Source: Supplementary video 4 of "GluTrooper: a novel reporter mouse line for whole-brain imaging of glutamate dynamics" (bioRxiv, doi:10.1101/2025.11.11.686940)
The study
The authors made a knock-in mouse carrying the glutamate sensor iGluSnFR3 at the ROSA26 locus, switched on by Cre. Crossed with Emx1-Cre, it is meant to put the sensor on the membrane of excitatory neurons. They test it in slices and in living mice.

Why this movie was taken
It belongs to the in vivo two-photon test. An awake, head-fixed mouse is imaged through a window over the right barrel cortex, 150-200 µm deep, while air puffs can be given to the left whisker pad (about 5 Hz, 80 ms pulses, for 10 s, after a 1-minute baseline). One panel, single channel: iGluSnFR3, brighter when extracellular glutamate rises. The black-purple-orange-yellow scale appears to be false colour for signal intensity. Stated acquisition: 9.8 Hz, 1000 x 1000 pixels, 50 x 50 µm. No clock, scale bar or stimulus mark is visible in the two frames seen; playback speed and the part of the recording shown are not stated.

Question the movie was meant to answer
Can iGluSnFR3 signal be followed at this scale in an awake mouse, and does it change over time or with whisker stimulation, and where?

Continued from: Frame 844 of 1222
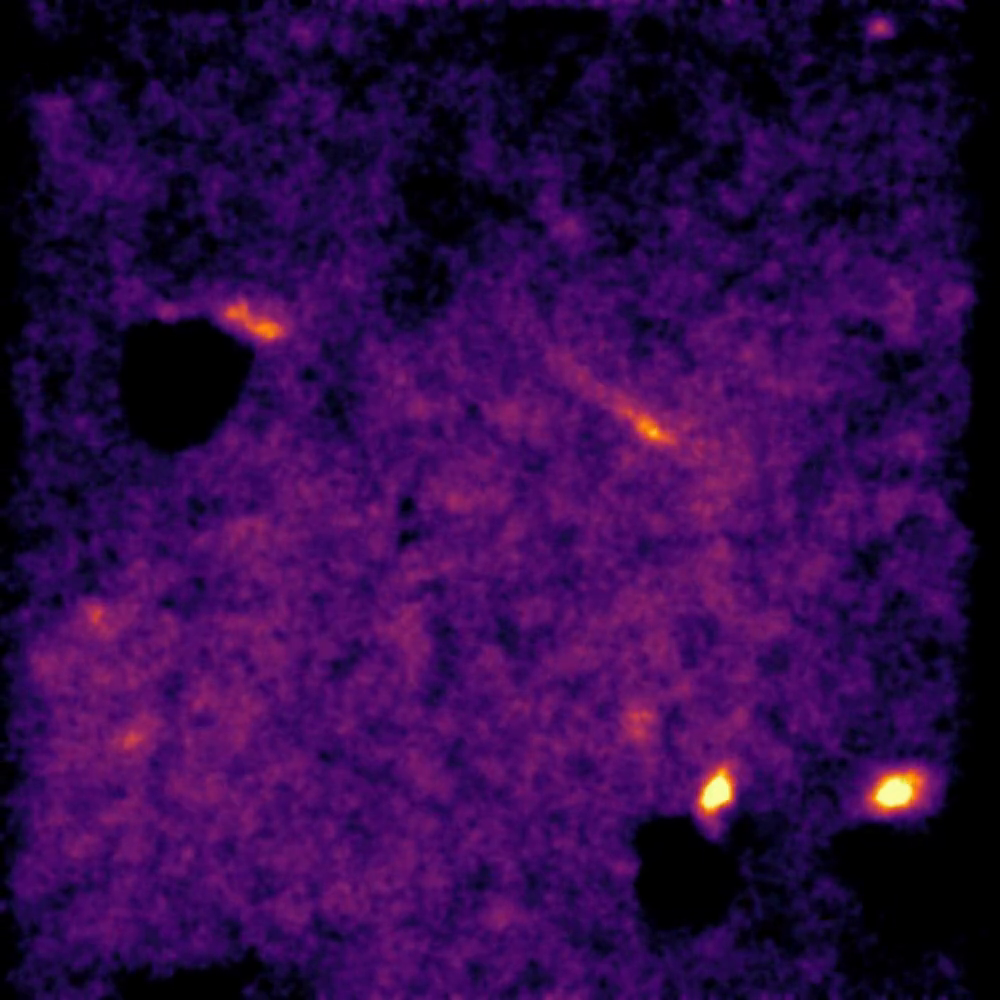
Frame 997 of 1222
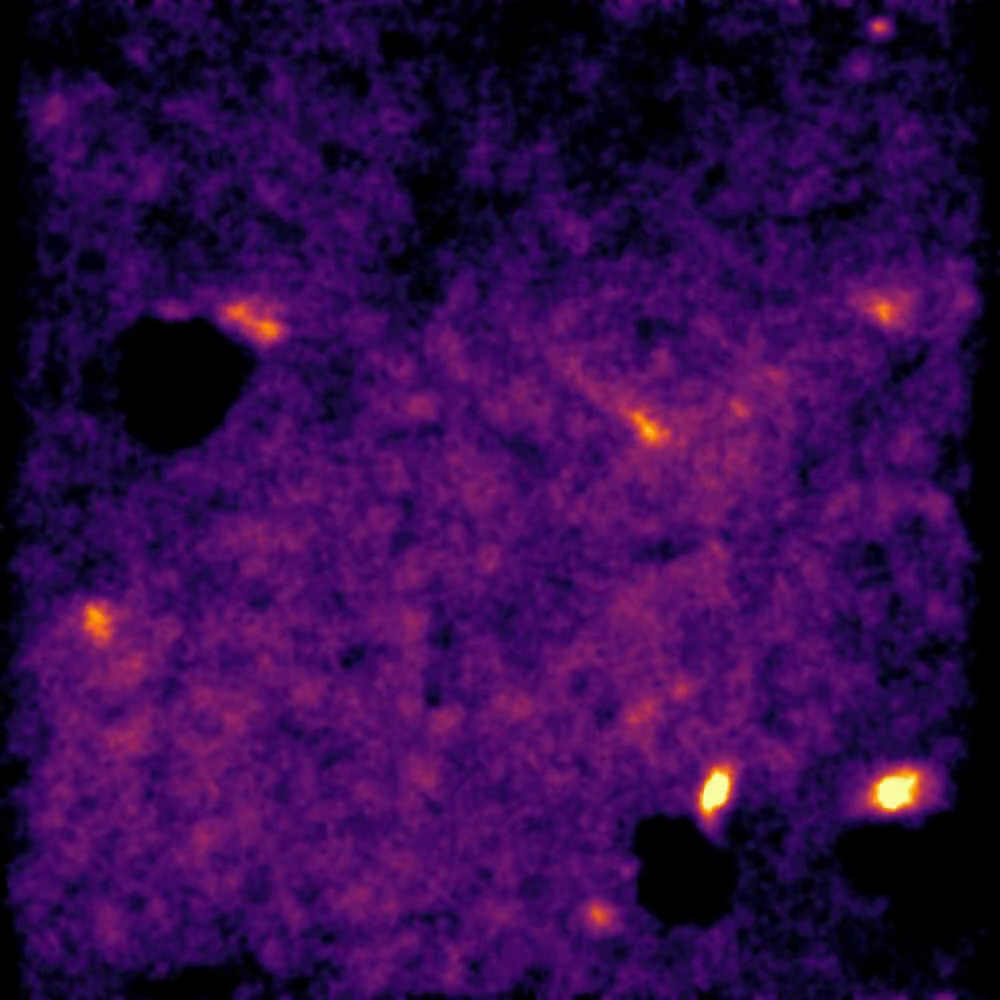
The cortex probably goes through another burst of shared activity near the end of this interval. Over about 15.6 s (if no frames were skipped, roughly 16-32 s after the expected end of the puffs), the neuropil stays low for most of the time, then brightens by about 9% within 2 s and begins to fade. Just after that peak, in the last 1.5-2 s, the neuropil-edge spot about 12 µm from the upper void reappears, as spots emerge beside the lower void and near the opposite edge, some 40 µm away. The two edge spots lie at places that flared before. Common network activity that recruits scattered synapses explains the diffuse rise and the separate spots together.

Movement is not excluded. The upper void is pointed at first and then becomes blunter and rounder, and the dark area beside the lower void shrinks a little as the rise begins. But far more sites brighten than dim, and the first edge spot rose earlier as the void became pointed and now returns as it rounds, so one focal plane does not explain it well.

The spot above the lower void brightens, fades, recovers and fades again, on its own schedule. The tapering process and the patch beyond it stay bright, as expected for dense sensor or autofluorescence.

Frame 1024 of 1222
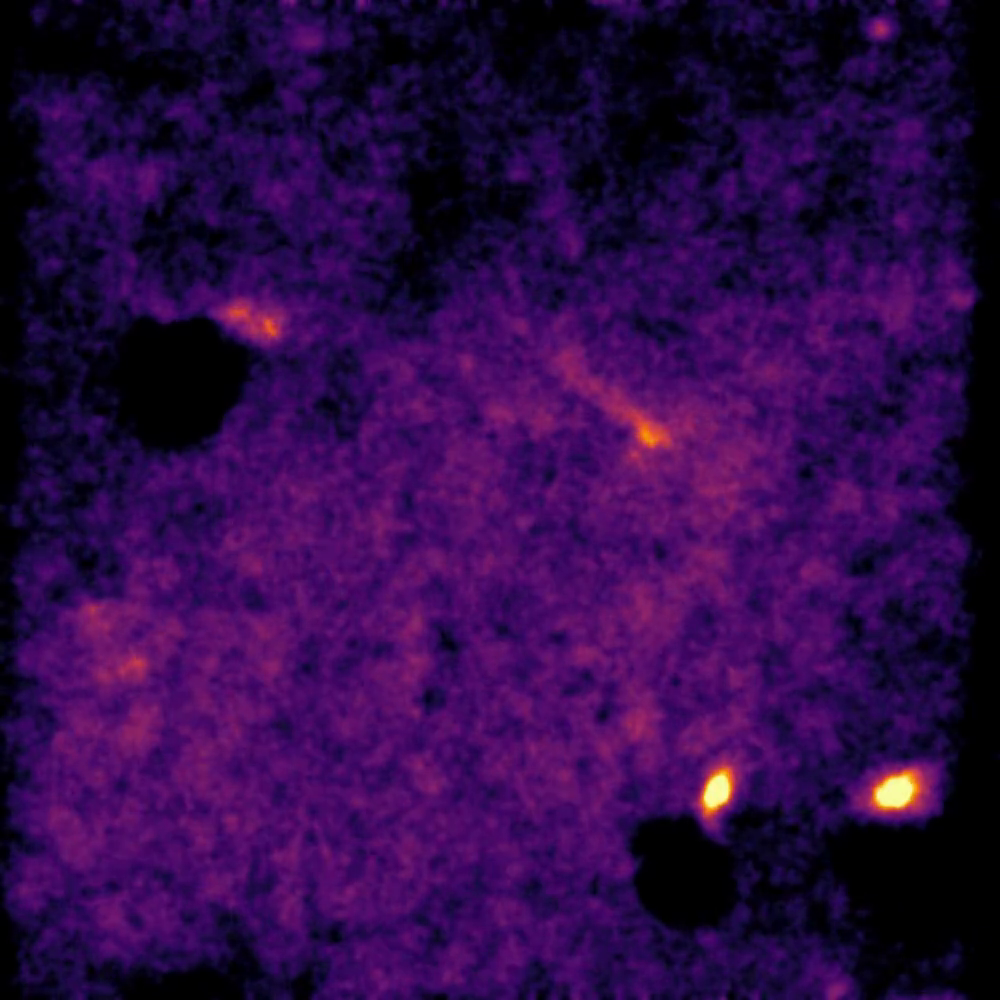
The three distant spots fade together, probably as a shared burst of glutamate release ends. Over about 2.8 s (if no frames were skipped, roughly 32-34 s after the expected end of the puffs), the one beside the lower void and the one near the opposite edge fall to near background within about 1.5 s, and the neuropil-edge spot follows more slowly, over about 2.5 s. The neuropil loses about 4-5% over the first 1.5 s and is then nearly steady. Different fading times suggest separate sites rather than one plane leaving focus, and averaging over a second or two would stretch the end of even a brief burst to this length.

Some movement accompanies the fall: the oblique process becomes a more continuous strand, roughly 6 µm long, and the upper void loses its remaining point. Opposite changes of this kind mean that a small shift in depth could add to the losses, so the case for release is not secure.

The spot above the lower void is nearly dark. The tapering process and the patch beyond it stay bright, but they look saturated on this display, so modest changes there could be hidden.

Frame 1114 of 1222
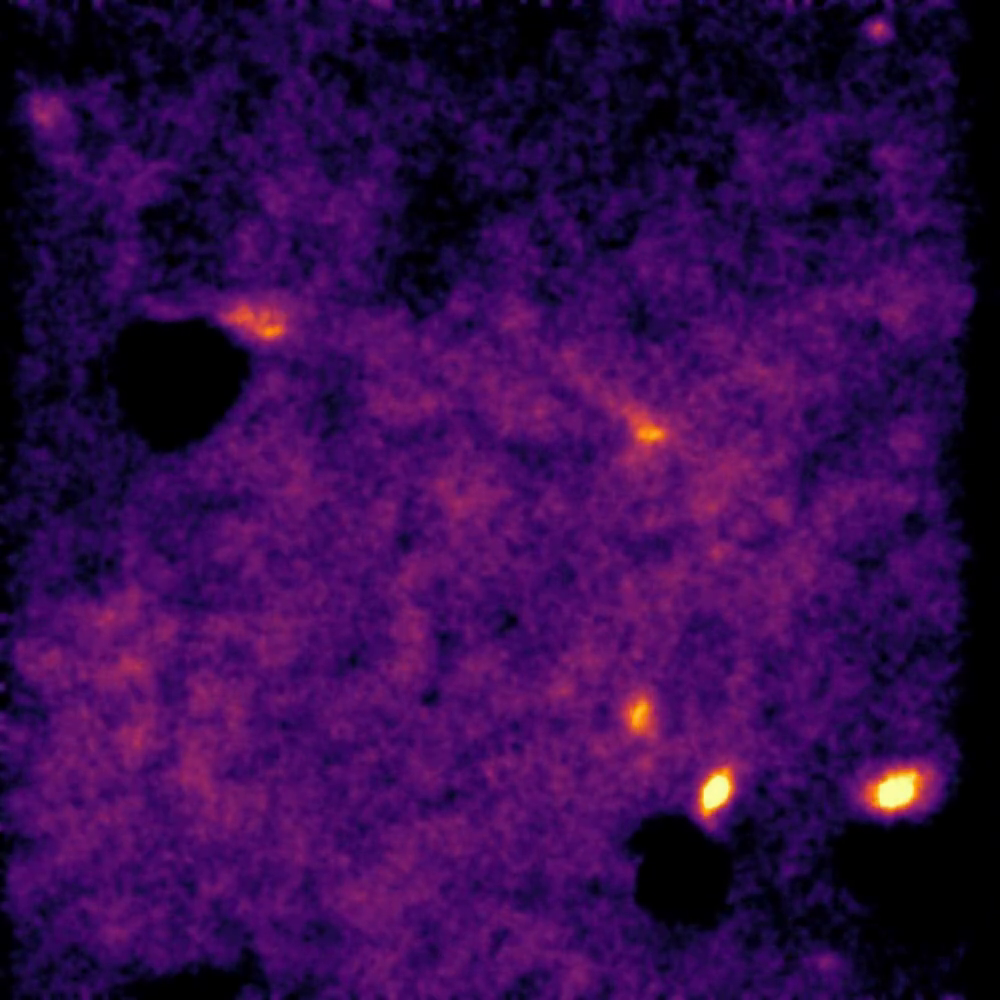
Scattered sites probably keep releasing glutamate spontaneously, some of them together. Over about 9.2 s (if no frames were skipped, roughly 34-44 s after the expected end of the puffs), the clearest event comes some 4.5-6.5 s in, when three spots spread over about 30 µm around and to the side of the lower void brighten together for about 2 s and fade. The neuropil is then level and the upper void keeps its size, so coordinated release at a few synapses, perhaps contacts of the same axon or cell group, fits better than movement.

The spot above the lower void brightens within about 2 s, fades over the next 3-4 s, stays nearly dark for about 1.5 s, then returns strongly in the last 1.5 s. Early on it is bright, and later nearly absent, while the upper void has much the same outline, which again favours varying release, with averaging stretching each event.

The last rise is less clear. A spot near the field's corner beyond the upper void, some 40 µm away, reappears with it as the upper void becomes more pointed and slightly smaller and the oblique process dims at the end nearer that void, so movement could explain all of this; shared activity remains possible.

A faint spot in the dim tissue beyond the oblique process comes and goes separately within about 3-4 s.

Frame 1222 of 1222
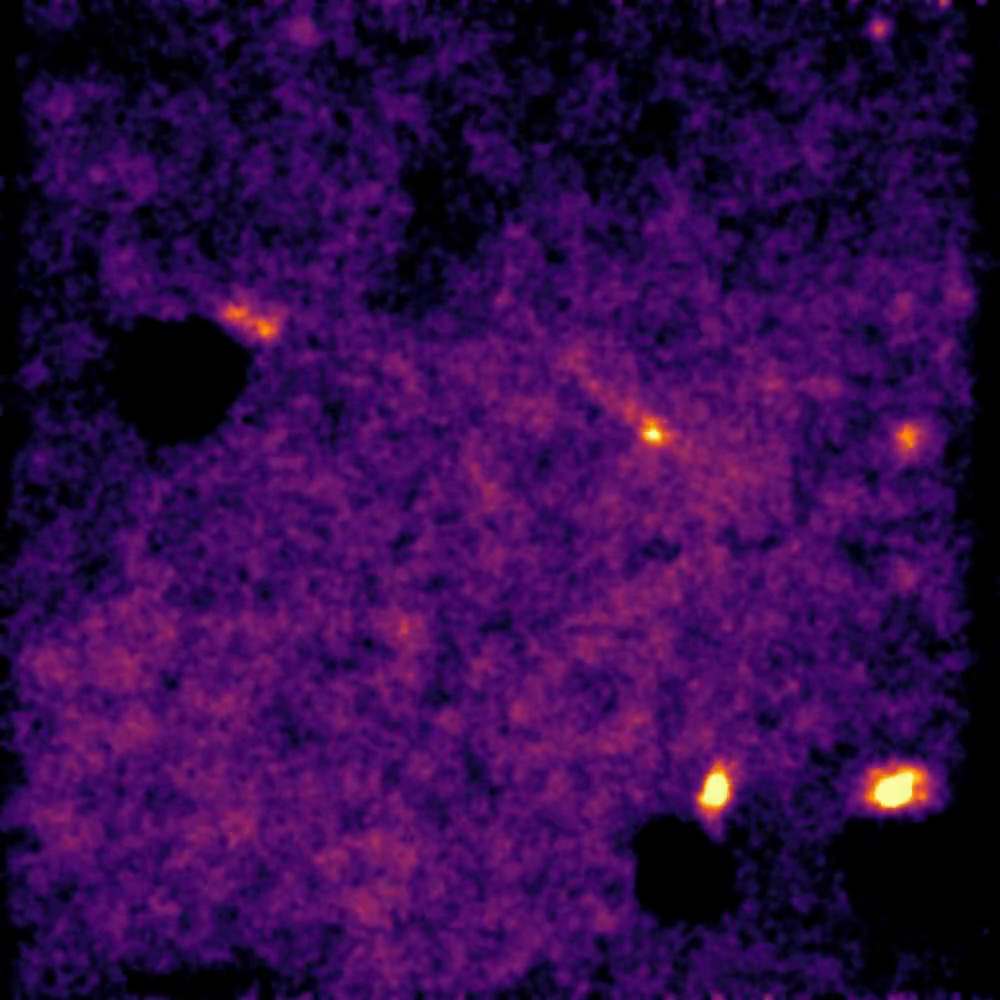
Scattered sites probably release glutamate spontaneously to the end, while the neuropil stays within about 2% of its level. Over about 11 s (if no frames were skipped, roughly 44-55 s after the expected end of the puffs), the spot near the corner fades within about 1.8 s, as the upper void becomes slightly rounder. The spot above the lower void weakens, flares again at about 3 s, is almost gone by 6-7 s, returns faintly and fades. The void changes little over the later part, which again favours varying release there, though small depth shifts remain possible.

The end of the oblique process nearer the lower void brightens slowly to one of the strongest signals in the field as its other end fades. This continues a trend of many seconds, so slow drift in depth explains it best.

In the last second or so, a compact spot appears about 13 µm beyond that end, with the void nearly steady, making it a good release candidate. The final frame is grainier, like the first, as expected if a running average of about 2 s has fewer frames at the ends. The mean neuropil signal hardly changes as the grain returns, so averaging does not explain the early diffuse rise; its cause stays open. Averaging does explain why brief releases look about 2 s long.

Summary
In barrel cortex, axon terminals release glutamate onto dendrites and spines, and uptake, mainly by astrocytes, clears it within milliseconds. iGluSnFR3 on excitatory membranes reports that extracellular pulse. Times assume 9.8 Hz, no skipped frames and a movie that starts with the recording. The grain shows that frames are averaged over about 2 s, so brief releases look about 2 s long.

In the first second the neuropil brightened, most in its dim part; averaging does not explain this and the cause is open. The neuropil then declined slowly, by about 10-15% over two minutes, with brief field-wide rises of about 9-12% near 12, 25, 63, 84 and 100 s. Small spots flared for about 2 s, and many more sites brightened than dimmed, as expected for release. The spot above the lower void flared more than 20 times, and several other sites flared repeatedly.

The tissue also moved. The upper void shrank over the first 11 s and then slowly enlarged, while the patch beside the lower void dimmed and recovered and the oblique process shifted its brightness from one end to the other, probably slow drift in depth. During the expected puffs (about 60-70 s), a field-wide rise peaked at about 63 s, some 20-25 sites were lit at once against about four usually, and the tissue slipped sideways by about 1 µm.

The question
The movie answers this largely for imaging. Sensor-bearing neuropil, a fine process and micrometre-sized spots can be followed for two minutes in an awake mouse (frames 1 to 1222), and signals change both locally and across the field. The best local candidates are the recurrent spot above the lower void (frames 334-487 and 1024-1222), the neuropil-edge spot (frame 844) and three spots that flared together while the neuropil and void were steady (between frames 1024 and 1114).

The movie suggests a whisker response but does not establish one. Frames 589-694 hold the densest ten seconds of brightened sites outside the grainy first and last seconds, with a 12% neuropil rise at the expected onset. But similar rises occur without puffs, there is only one trial, no mark confirms timing, and the 1 µm slip could bring new structures into view.

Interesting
1. The spot above the lower void fluctuates throughout, and a neighbour about 2.5 µm away flared five times (near 15, 26, 65, 85 and 102 s), each time while the first was dim or dipping. These could be two boutons or spines with separate release, or structures at different depths. Confidence in varying release is moderate. Fast volumetric imaging with a structural marker, a glutamate-insensitive sensor control and local release block would test it.

2. The neuropil brightens across the whole field in bursts. Shared network activity is likely, with movement as the rival; confidence is moderate. Simultaneous field potential recording, whisker and body video, and a glutamate-insensitive sensor would separate them. Many puff trials aligned to onset, without averaging across frames, would show whether the rise at 63 s was evoked.

3. Bright structures hug both voids, and the upper void changes outline and size slowly. They could be processes along capillaries or cell bodies, or autofluorescent perivascular cells; if the void is a vessel, diameter change could add to depth drift, but confidence in that is low. A plasma dye, nuclear label, spectral imaging, Cre-negative littermates and repeated z-stacks would distinguish these.

